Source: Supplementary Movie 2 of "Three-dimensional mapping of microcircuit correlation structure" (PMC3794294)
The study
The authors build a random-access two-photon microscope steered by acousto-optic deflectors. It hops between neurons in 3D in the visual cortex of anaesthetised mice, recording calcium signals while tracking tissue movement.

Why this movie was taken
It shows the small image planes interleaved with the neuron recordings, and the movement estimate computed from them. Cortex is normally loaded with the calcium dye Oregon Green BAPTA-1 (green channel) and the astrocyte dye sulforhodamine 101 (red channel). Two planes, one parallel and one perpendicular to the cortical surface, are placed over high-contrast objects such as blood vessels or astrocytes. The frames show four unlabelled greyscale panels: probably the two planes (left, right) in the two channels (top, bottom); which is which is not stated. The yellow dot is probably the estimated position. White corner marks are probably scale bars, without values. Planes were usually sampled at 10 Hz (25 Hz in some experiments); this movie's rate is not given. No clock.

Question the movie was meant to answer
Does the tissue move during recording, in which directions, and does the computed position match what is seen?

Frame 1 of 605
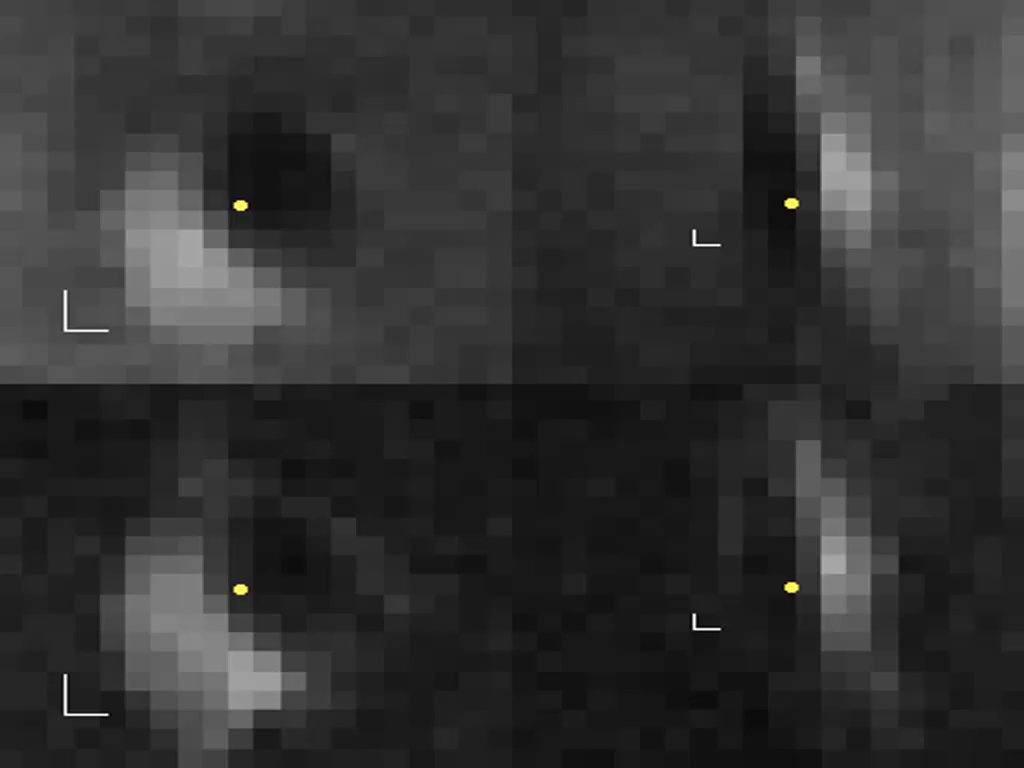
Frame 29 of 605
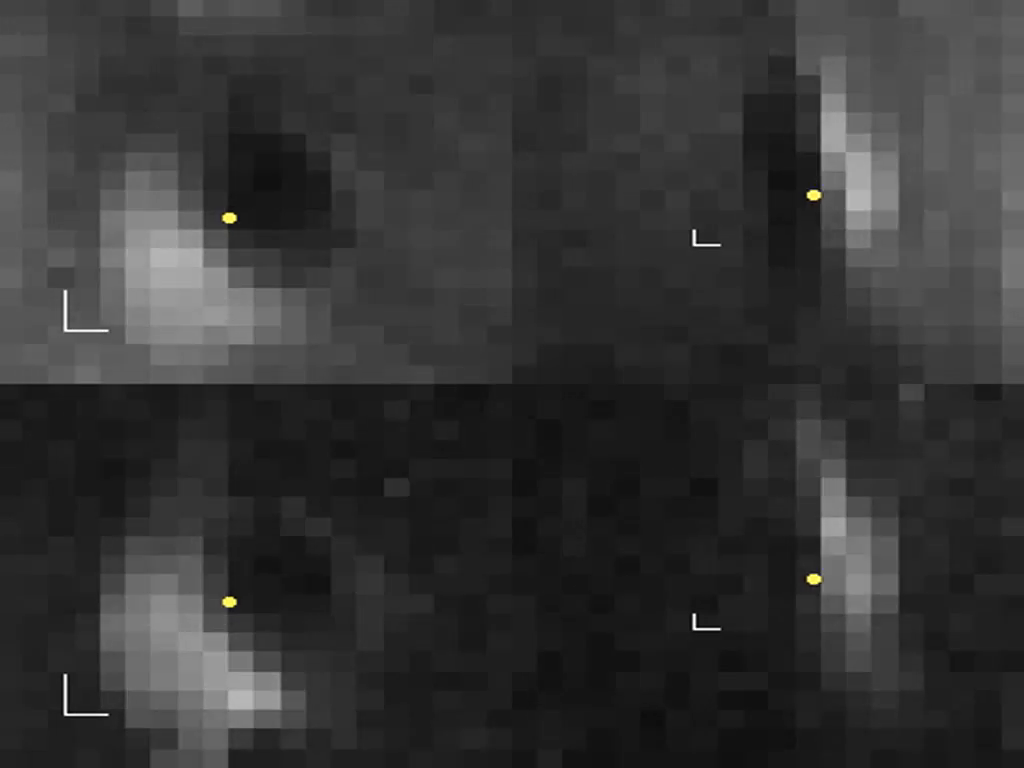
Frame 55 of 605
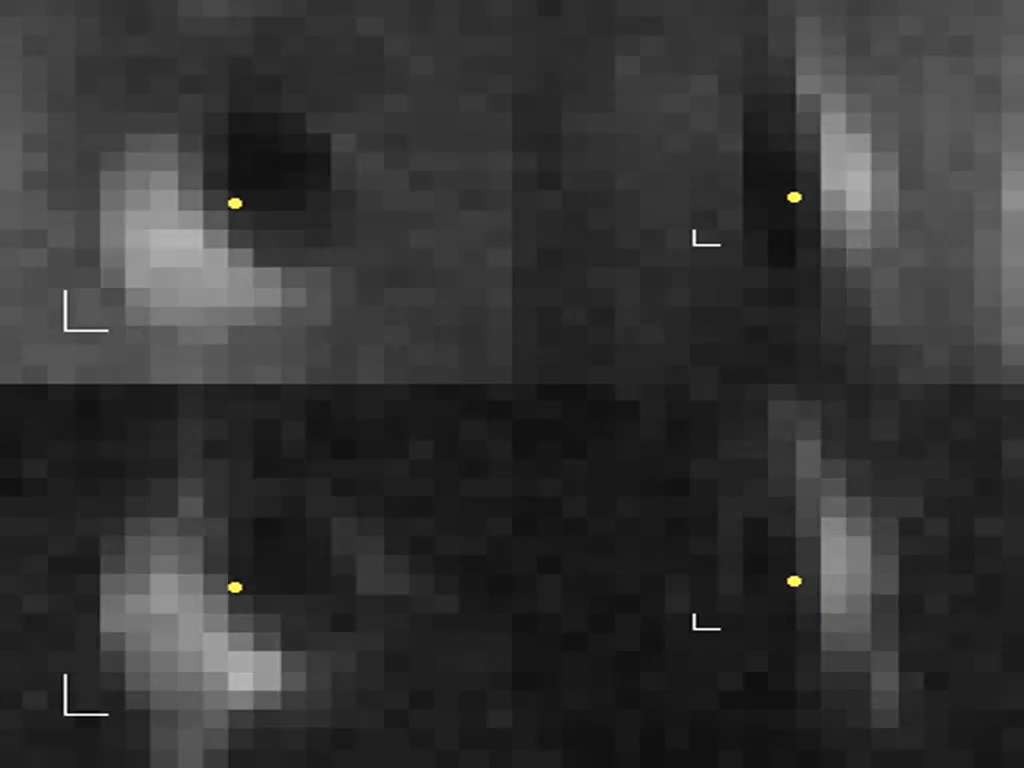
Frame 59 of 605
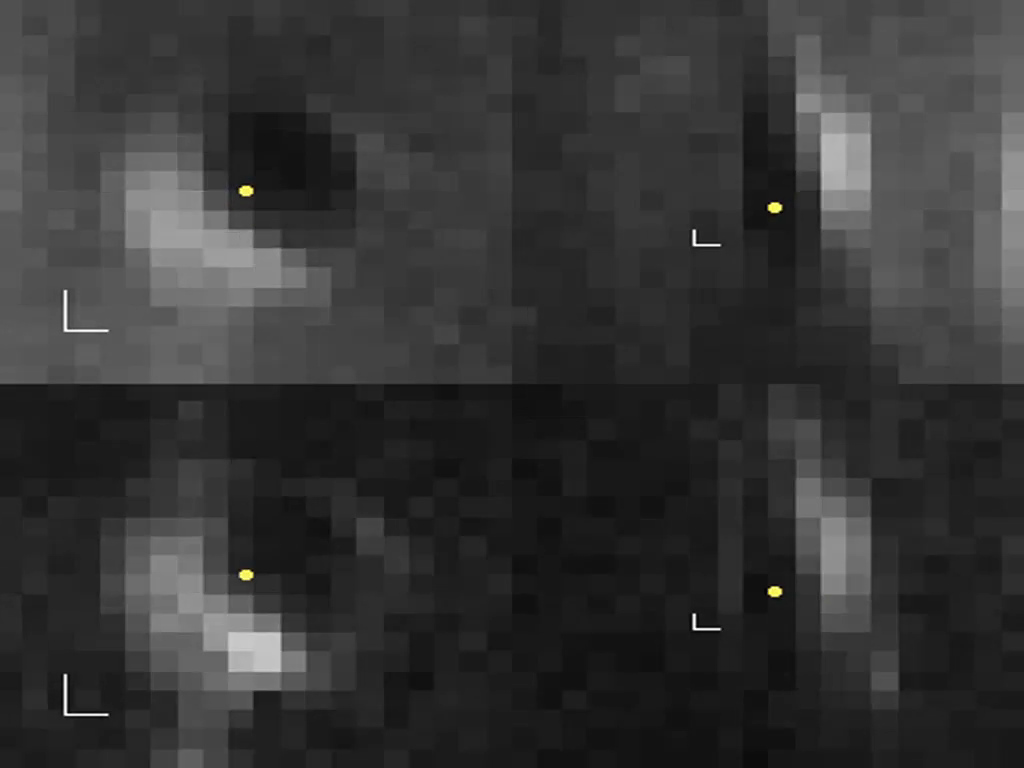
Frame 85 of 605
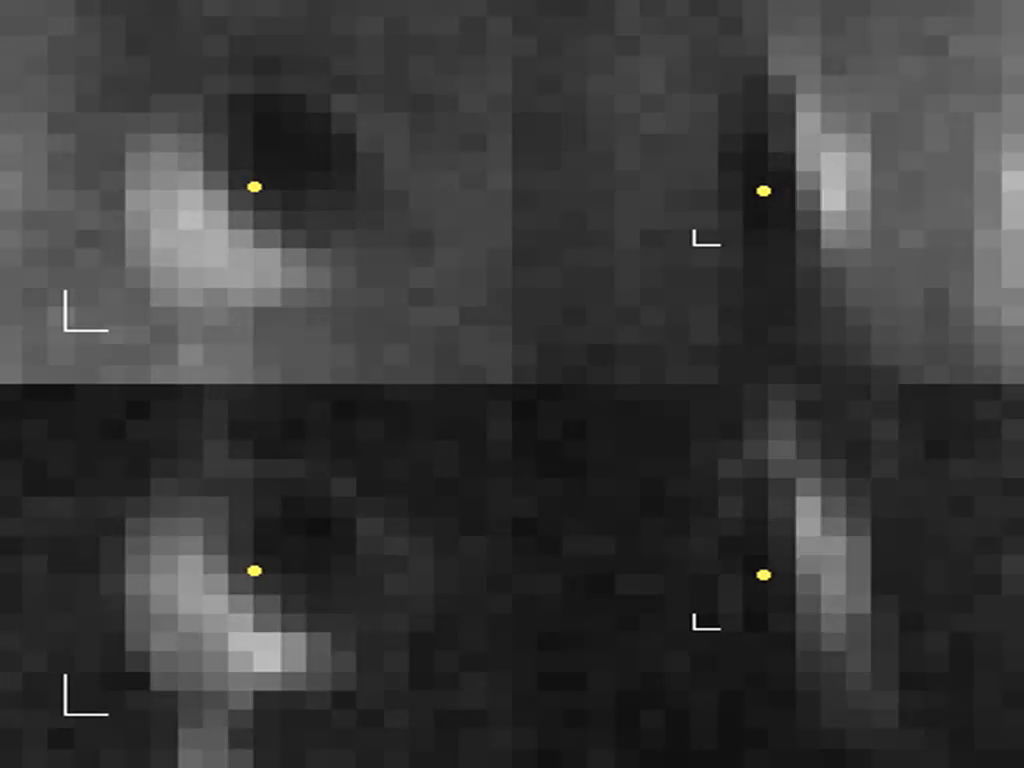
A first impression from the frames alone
The cell's tip is spectrally different from its body, so it may be an endfoot or a second perivascular cell. In the lower channel the tip is usually the brightest point of the object. In the upper channel it is much dimmer than the body, which is brightest further from the lumen. The difference persists at 1, 59, 190, 259, 471 and 605 while the whole object moves together. In normal two-photon imaging both channels share one excitation focus, so a different focal depth per channel is unlikely. Inference: the tip may be an endfoot or process with high sulforhodamine and little Oregon Green, an overlapping second astrocyte, or an autofluorescent perivascular macrophage. The notes use the spot as a landmark but do not explain it.

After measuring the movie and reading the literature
Cell looks redder towards vessel; cause unsettled
In one movie, one glia-like cell beside a blood vessel is brightest at its tip in one colour channel and in its body in the other, but the movie cannot tell whether its dyes truly differ, a second cell lies there, or the background colours it.

One glia-like cell beside one vessel is brightest at its tip in the lower channel and in its body in the upper. This is real: the reversal holds in 99.7% of 303 registered frames, and in 96% with whole-pixel tracking. The frames repeat one cell in one movie; Movie1 cannot test it. The tip/body double ratio averages 1.39. Nothing saturates and no frames repeat, and display scaling cannot reverse rank.

What is not settled is the cause. The first reader proposed a tip of different spectrum, an endfoot or second cell. The colour is instead graded. With the dark floor subtracted, the lower/upper ratio falls from 1.2 on the vessel side to 0.37 outside the body, and from 1.08 to 0.41 across the cell in the perpendicular plane. The far wall falls from 0.54 to 0.15. A channel shift is too small, at half a pixel against two to three.

A simple explanation is mixing: the body's samples gain green from bright neuropil, the tip's lose it to the dark lumen. One cell colour plus these backgrounds fits to about 1.7 grey levels. I first took this as strong evidence, helped by a control in which a redder tip raised the residual. A stricter control goes against that: a synthetic filled cell with a truly 1.5 times redder tip is also fitted by one colour, to 0.9. The test therefore cannot exclude a real difference. The fit also needs the cell to fill only 16-29% of each sample, and worsens to 4.7 with even neuropil. The paper's focus is 0.5 by 3 micrometres, so a cell body should largely fill it; a near-filled one-colour model misses tip and body by about 10 levels.

I therefore place a real dye difference within one perivascular cell slightly ahead (40%), then mixing (33%), then two overlapping structures (22%), the last helped by a strand above and below the cell. Nothing points to a macrophage. Against a fixed tip property, its brightness falls during the movie and follows tissue position. Channel identity, pixel size, cell type and endfoot are inferred, and the deciding fine stack, single-dye control and staining cannot be done here.

All nine source figures were opened; only Figure 2A shows motion planes, without separate channels, and the text read does not report this. Sulforhodamine in endfeet is known (PMC3324425; PMC5328990). What is left as new is a two-dye gradient in one cell of uncertain cause, so interest is low.

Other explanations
(1) One evenly dyed cell mixed with green neuropil at the body and dark lumen at the tip, 0.33. For: fits to 1.7-1.8 with partial fill; background is 88-90 left, 58-62 right, 22 lumen; if the body keeps 75% neuropil and the tip none, the double ratio is 1.04. Against: the test is weak. A control with a filled cell truly 1.5 times redder at the tip was still fitted by one colour (rms 0.91), so a good fit cannot exclude a real difference; only 2.0 times failed clearly (tip residual 6.5). My earlier control (tip made 15% redder, residual 8.0) only shows the real tip lies at the edge of the allowed range. The fit needs cell fill of only 0.16-0.29 and bright neuropil behind the body; with even neuropil of 60 it worsens to 4.7, tip 8.3. (2) Two overlapping structures, 0.22: OGB-rich neuron at the body, or second astrocyte, SR101-labelled oligodendrocyte or perivascular macrophage at the tip. For: a lower-channel strand above and below the cell (77 against about 35). Against: smooth gradient, no border; the macrophage has no specific support. (3) Channel misregistration, 0.04: half a pixel cuts unexplained variance 17% to 10%, but peaks are 2-3 pixels apart and redness rises on both vessel sides. (4) Noise, saturation, display or detector lag, 0.01.

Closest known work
Nearest: PMC3324425 (passages opened): sulforhodamine labels astrocyte bodies and endfeet in vivo; vessels are covered by endfeet, astrocyte bodies or pericytes. Same: labelled body and vessel-facing part. Differs: intravenous dye, no Oregon Green ratio in passages read. PMC5328990 (passages opened): SR101 reaches endfeet, is weak in distal processes, also labels oligodendrocytes; no OGB ratio. PMC6362239 (passages opened): SR101 endfeet on mouse cortical vessels. PMC3468146 (passages opened): OGB + SR101 in spinal astrocytes, cell bodies only. PMC4632942 (passages opened): genetic sensor in soma and endfeet. PMC5519560 (abstract only): OGB neuropil signal. Left as new: only the two-dye gradient from body to vessel side, in 1 cell, with unsettled cause; I found no paper measuring that ratio.

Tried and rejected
My first report favoured mixing at 0.6; the false-negative control and the published focus size removed that. Its raw ratios on the far wall were partly a dark-floor effect; floor-subtracted values replace them. Rejected: global channel shift, saturation and repeated frames, registration as cause (96% with whole-pixel tracking), a discrete colour spot. Bleaching or drift does not create the reversal, though tip brightness does change. Repeat in Movie1 impossible.

